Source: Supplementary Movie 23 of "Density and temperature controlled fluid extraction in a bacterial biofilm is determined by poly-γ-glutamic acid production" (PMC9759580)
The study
The authors dry a 3 µl droplet of bacteria on MSgg agar, which usually leaves a dense 'coffee ring' of cells at the rim and a sparser interior. They film the first hours of growth from below, through the agar, and ask how cell density, temperature and matrix genes affect fluid and movement in the colony.

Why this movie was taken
To look at places away from the dense rim, since clumps formed in liquid culture can also seed dense patches. It appears to be a stitched strip across one deposit, with dark margins left and right; bright spots lie on a dark background. The paper does not say what the spots are (cells or added fluorescent beads are possible), nor the strain or temperature for this movie. Yellow circles were added by the authors; their meaning is not stated. Seven frames; printed clock 0 to 60 min (zero not defined). Scale bar 100 µm.

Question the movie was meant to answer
Does anything change across the deposit during this hour, and if so, where, inside or outside the circles?

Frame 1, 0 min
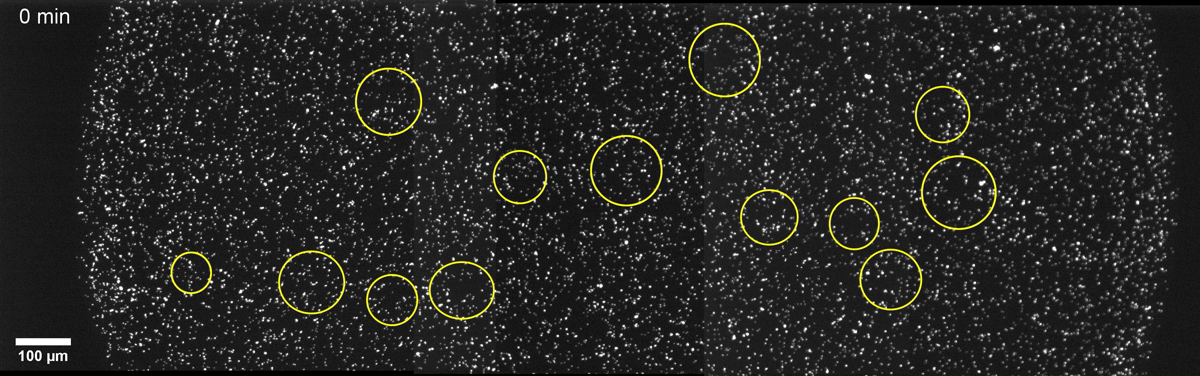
A young *Bacillus subtilis* deposit lies on MSgg agar, its cells stranded where the droplet dried, and water is probably what limits them most. Flagella can propel cells only through a liquid film. From other work, it has been proposed that matrix exopolysaccharide draws water out of agar osmotically, though in older biofilms edge expansion was traced to cell division rather than swelling (PMC9486643); surfactin lowers the water's surface tension and lets a thin layer flood the agar (PMC4616241). Such secretions build up locally, so a crowded patch might become wet before sparse neighbours do. The coffee ring normally supplies that crowding; this experiment asks whether clumps carried over from liquid culture could do the same in the interior.

At clock zero the deposit, about 2 mm across, carries discrete spots throughout, with only modest crowding near its lateral edges and no solid dense rim. If the spots are cells, most sit singly or in small groups; if they are beads, they would report fluid movement while the bacteria stay unseen, and spot density would not measure cell density. Apart from one large circle that holds a bright cluster, the circled regions hold no obvious large clumps, the brightest interior clumps lie outside them, and their centres are if anything slightly sparser than the surroundings. The circles may therefore mark later events, or clumps this signal does not show. One frame cannot show whether anything is moving, so this is the baseline arrangement.

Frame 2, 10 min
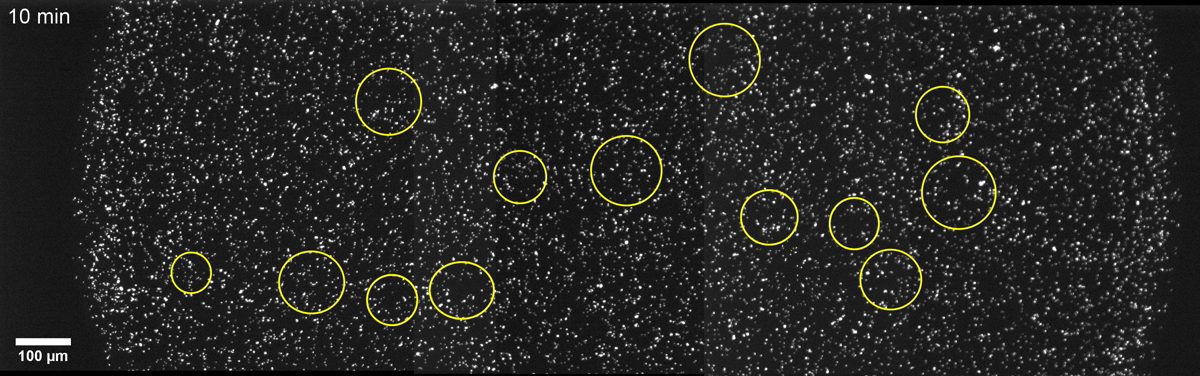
Most of the deposit is still immobile, but liquid may already be appearing at its two margins and in one or two places inside. Almost all interior spots keep their positions and groupings over these ten minutes, whether they are cells or beads, which fits a surface film too thin to free them, with capillary forces probably pinning them to the agar. Movement that returned to its starting point between frames would be missed.

The first exception is the outermost fringe at both margins, where isolated spots lie roughly 5-10 µm farther out while neighbours just inside stay fixed; that argues against whole-field drift and might reflect slight local wetting. The second is the large circle holding the bright cluster, some 390 µm from the nearer margin: the cluster itself stays put, but several spots near it shift by a couple of micrometres, more than in uncircled interior patches. A circle near the upper cut edge of the strip shows a fainter change, and a small uncircled group right at that cut edge also moves. No clear increase in spot number is visible, so growth is not evident. One interval cannot establish spreading, but the large circle is too far from the margin for the rim to be the obvious cause.

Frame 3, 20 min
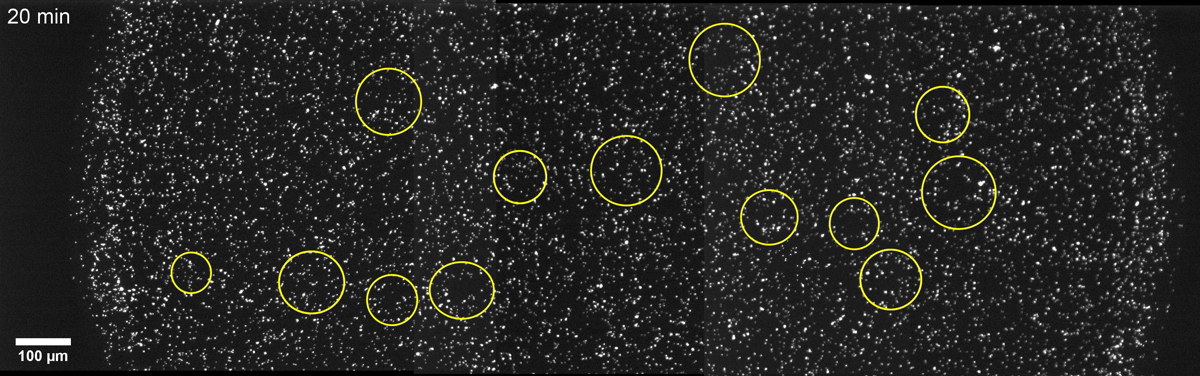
The deposit now mobilises in two kinds of place: along both margins and in scattered interior patches. At each margin a strip reaching about 75 µm inward has rearranged, with spots gathered into short rows and tight clumps along a narrow line parallel to the boundary. Uncircled clusters farther in hold their positions, so this is not drift of the whole field. Outward spread of the outermost spots remains slight, a few micrometres.

Inside the deposit, the large circle with the bright cluster keeps rearranging, and about four other circles, hundreds of micrometres from either strip, now show spots near their centres shifted by about 2 µm. The remaining circles still match their static surroundings. The interior changes are small, but they sit inside circles and far ahead of the margins, so water is probably collecting at several separate points rather than only at the rim.

Capillary forces at the boundary of a thin liquid film could be collecting loosened cells or beads at the margins and nudging them inside the circles. Active swimming cannot be excluded at ten-minute sampling. Growth alone explains it poorly, because spots do not obviously multiply.

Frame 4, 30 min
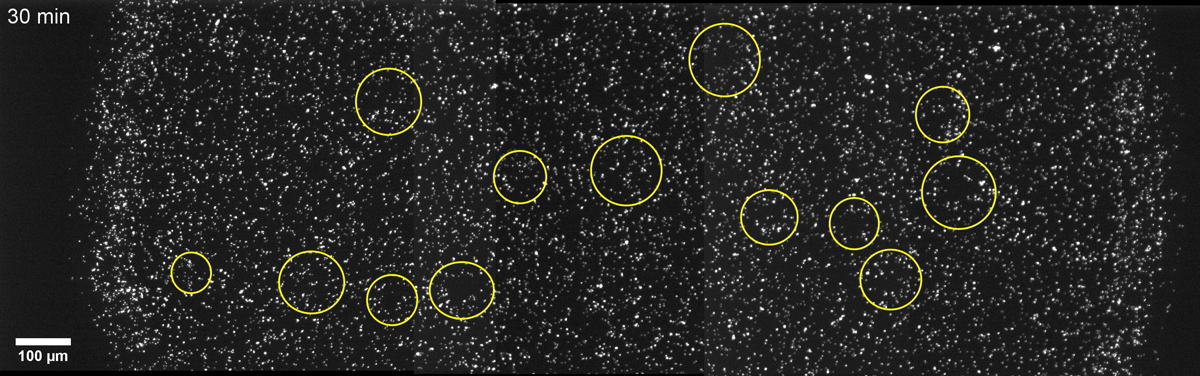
The circled interior patches are now mobilising on their own. In nearly every circle the spots near the centre have shifted over these ten minutes, typically by about 2 µm and on average outward from the circle's middle, while uncircled interior between them stays pinned. Even the small circle nearest one margin loosens at its core, with a strip of unmoved spots still separating it from the rim band. The brightest uncircled clumps do not move, so a bright clump is not what starts a patch. Local pools of liquid forming around unseen clumps of cells, and pushing loose spots outward as they widen, would explain this; swimming alone should not give a consistent outward push, though a growing unseen clump could.

At both margins the mobile band also advances, by about 30-45 µm, and sweeps many spots inward, so that the crowded line sits farther in and its former place has thinned. A few of the outermost stragglers hold the slightly more outward places they had taken earlier, while spots just inside them leave for the interior. The deposit is therefore rearranging from the rim inward and from the patches outward, without visibly expanding.

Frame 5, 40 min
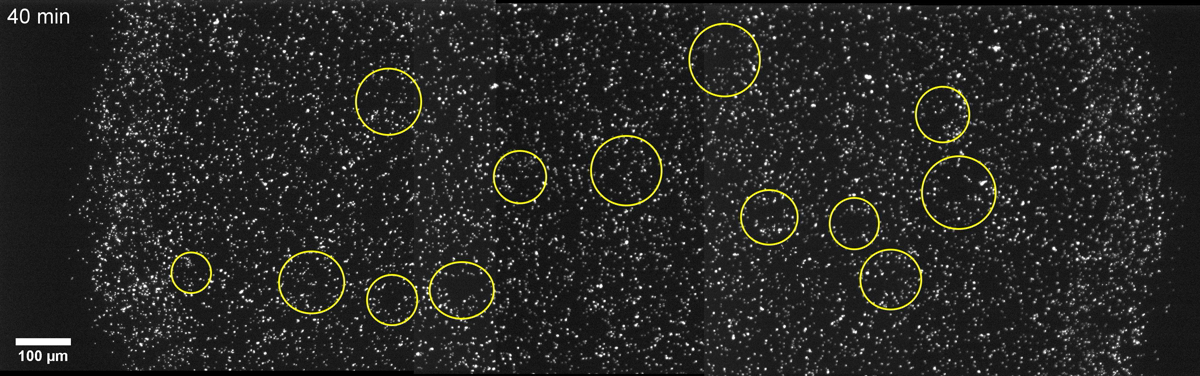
The mobile zones are spreading on both fronts: inward from the margins, and outward inside the circles. All the circled patches now show displaced spots, and this is their strongest change so far: the disturbed areas have widened from roughly 30-90 µm to 40-110 µm across, and spots partway out from their centres move outward, typically by about 2 µm. Two neighbouring patches, including the large circle with the bright cluster, have joined into one disturbed area. The uncircled interior remains pinned, so these patches were not reached from the rim. Small pools widening around local sources fit best.

At both margins the inner boundary of the crowded band has moved roughly 50 µm toward the centre in ten minutes, part of its former position has thinned, and on one side it now reaches the outer edge of the small circle nearest the margin, whose core had already loosened. Spots just ahead of the fronts and the outermost stragglers hold their places, which rules out drift of the deposit.

This strengthens the wetting-front reading: water probably frees pinned cells or beads while flow or capillary forces gather them near the advancing edge. Spots are redistributed rather than multiplied. At about 5 µm per minute, the rim front is far slower than typical *B. subtilis* swimming in liquid, so wetting probably sets its pace, though cells could still swim behind it.

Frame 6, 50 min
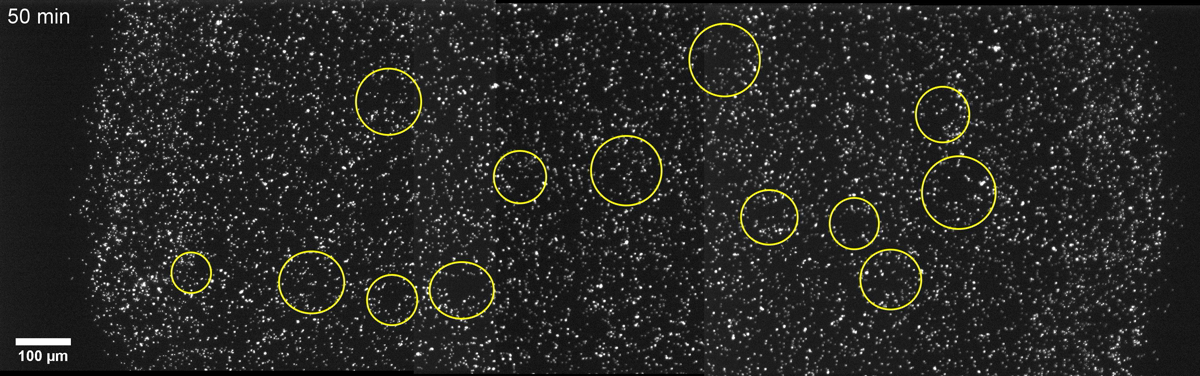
The rim fronts keep advancing inward by about 40 µm, and on one side the front now overruns the small circle nearest the edge. Crowding has built up along that circle's outer, upper side and the compact group within it has loosened into a more scattered patch, while at least some spots lower in the circle hold their places. The core of this patch had begun to loosen before the front arrived, so here two mobile zones, one local and one from the rim, probably merge.

The other circled patches continue to rearrange independently in the deep interior, but the movement is shifting outward: in several, the central spots have become quiet while those nearer the outline move, leaving a thinner middle. That is what a pool edge passing outward and dropping its spots behind it would do, a small counterpart of the rim front. Uncircled interior between the patches still looks pinned.

Behind the rim fronts, many clumps in the outer part of the band keep their positions to within a few micrometres, as do the outermost stragglers. That argues against free swimming of the spots throughout the wetted strip: rearrangement is concentrated near the moving edge, where capillary forces or flow probably loosen cells or beads, leaving some stuck or resettled behind.

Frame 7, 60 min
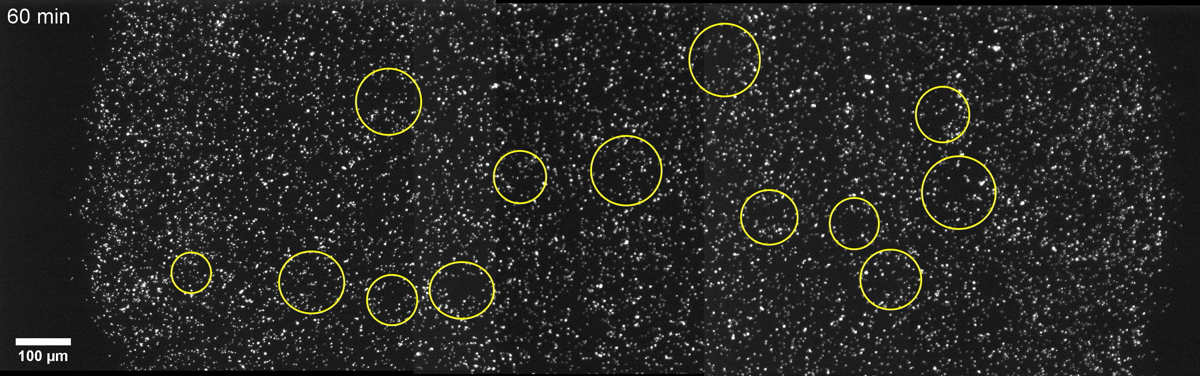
The rim fronts advance inward again by roughly 60-85 µm, at least as fast as before, and one has now passed the small circle nearest the edge. The crowd that had gathered above that circle has thinned, while new loose groups of spots have appeared on its inward side. On the opposite side the front has come within a few tens of micrometres of the large circle with the bright cluster, so the rim zone is closing on a patch that has been mobile since early on.

Inside the passed circle, the spots remain rearranged rather than settled, but the larger clumps nearer the rim largely keep their places. This supports brief mobilisation: flow or capillary forces at the wet edge probably move loose cells or beads, while others stay attached or soon settle again.

In the other circles spots still shift, mostly toward the outlines, but the net outward push has faded, as if the pools are widening more slowly or meeting firmly held neighbours. Between circles and ahead of the fronts, recognisable groups remain pinned. The number of spots has changed by only about 3% over the hour, so the deposit has redistributed them rather than visibly grown. What drew out the water is untested here.

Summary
This young *B. subtilis* deposit starts dry, its cells stranded on agar, and the movie is consistent with water returning both at the rim and at scattered points inside. From other work, matrix has been proposed to draw water osmotically from agar, and surfactin eases wetting (PMC4616241); none of these is tested here. From 0 to 10 min almost all spots, cells or beads, stay put, except at the outermost fringes and in one or two circles. By 20 min narrow bands form just inside both margins and about five circles show small shifts; by 30 min nearly all circles, and by 40 min all of them, have moved. From 20 to 60 min both rim bands advance inward at about 5 µm per minute, reaching roughly 250-290 µm inside the margins. Inside the circles, spots shift by about 2 µm and on average outward, most strongly from 20 to 50 min, and the disturbed patches widen to roughly 40-110 µm. Crowding sharpens near each rim front, then relaxes behind it, while the outermost stragglers move out only a few micrometres early on. The number of spots stays within about 3%, so they are redistributed, not multiplied. Capillary forces or flow at the edge of a thin liquid film probably free and carry loose spots, then leave many stuck or resettled. The uncircled deep interior stays pinned.

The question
Yes, the deposit changes, in two places: at the two margins, and inside the circles. The margin change is larger and is plain from 20 min. The circles change by much smaller distances, but separately from the rim and far ahead of it: one from the first ten minutes, about five by 20 min, and all by 40 min. The small circle nearest one margin loosens at its core by 30 min, before the rim front overruns it around 40-50 min. Uncircled interior between them does not change, apart from a few groups at the cut edges of the strip and areas close to circles late on. The circles therefore most likely mark places where local wetting starts away from the rim. The movie does not show what lies at their centres: one holds a bright cluster, most do not, and the brightest uncircled clumps never move. If the spots are beads, unseen clumps of cells could be the sources.

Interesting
First, the patches behave like small copies of the rim: activity starts in the middle, spots are pushed outward, and the middle later quietens and thins slightly. I am confident that they move and that the push is outward, less so that liquid pools cause it, since a growing unseen clump could also push. Bright-field images of the same circles, with bead-only and killed-cell deposits, would show whether live cell clumps sit at the centres.

Second, both rim fronts advance at similar speeds although the rim is only modestly crowded in spots, and crowding travels with the front and then relaxes. This suggests a capillary edge that sweeps loose spots along and drops them, rather than division. I am moderately confident. Imaging every few seconds with separately labelled cells and beads, plus a flagellin (*hag*) mutant, would separate sweeping from swimming; deposits of graded density would test what sets the start.

Third, some of the outermost stragglers stay almost fixed while spots just inside are swept inward. A dry or pinned outer border may confine the liquid at this stage. I am moderately confident they stay put, less so why. Film thickness could be measured by interferometry, comparing wild type with surfactin-deficient (*srfAA*) and exopolysaccharide-deficient (*eps*) mutants.

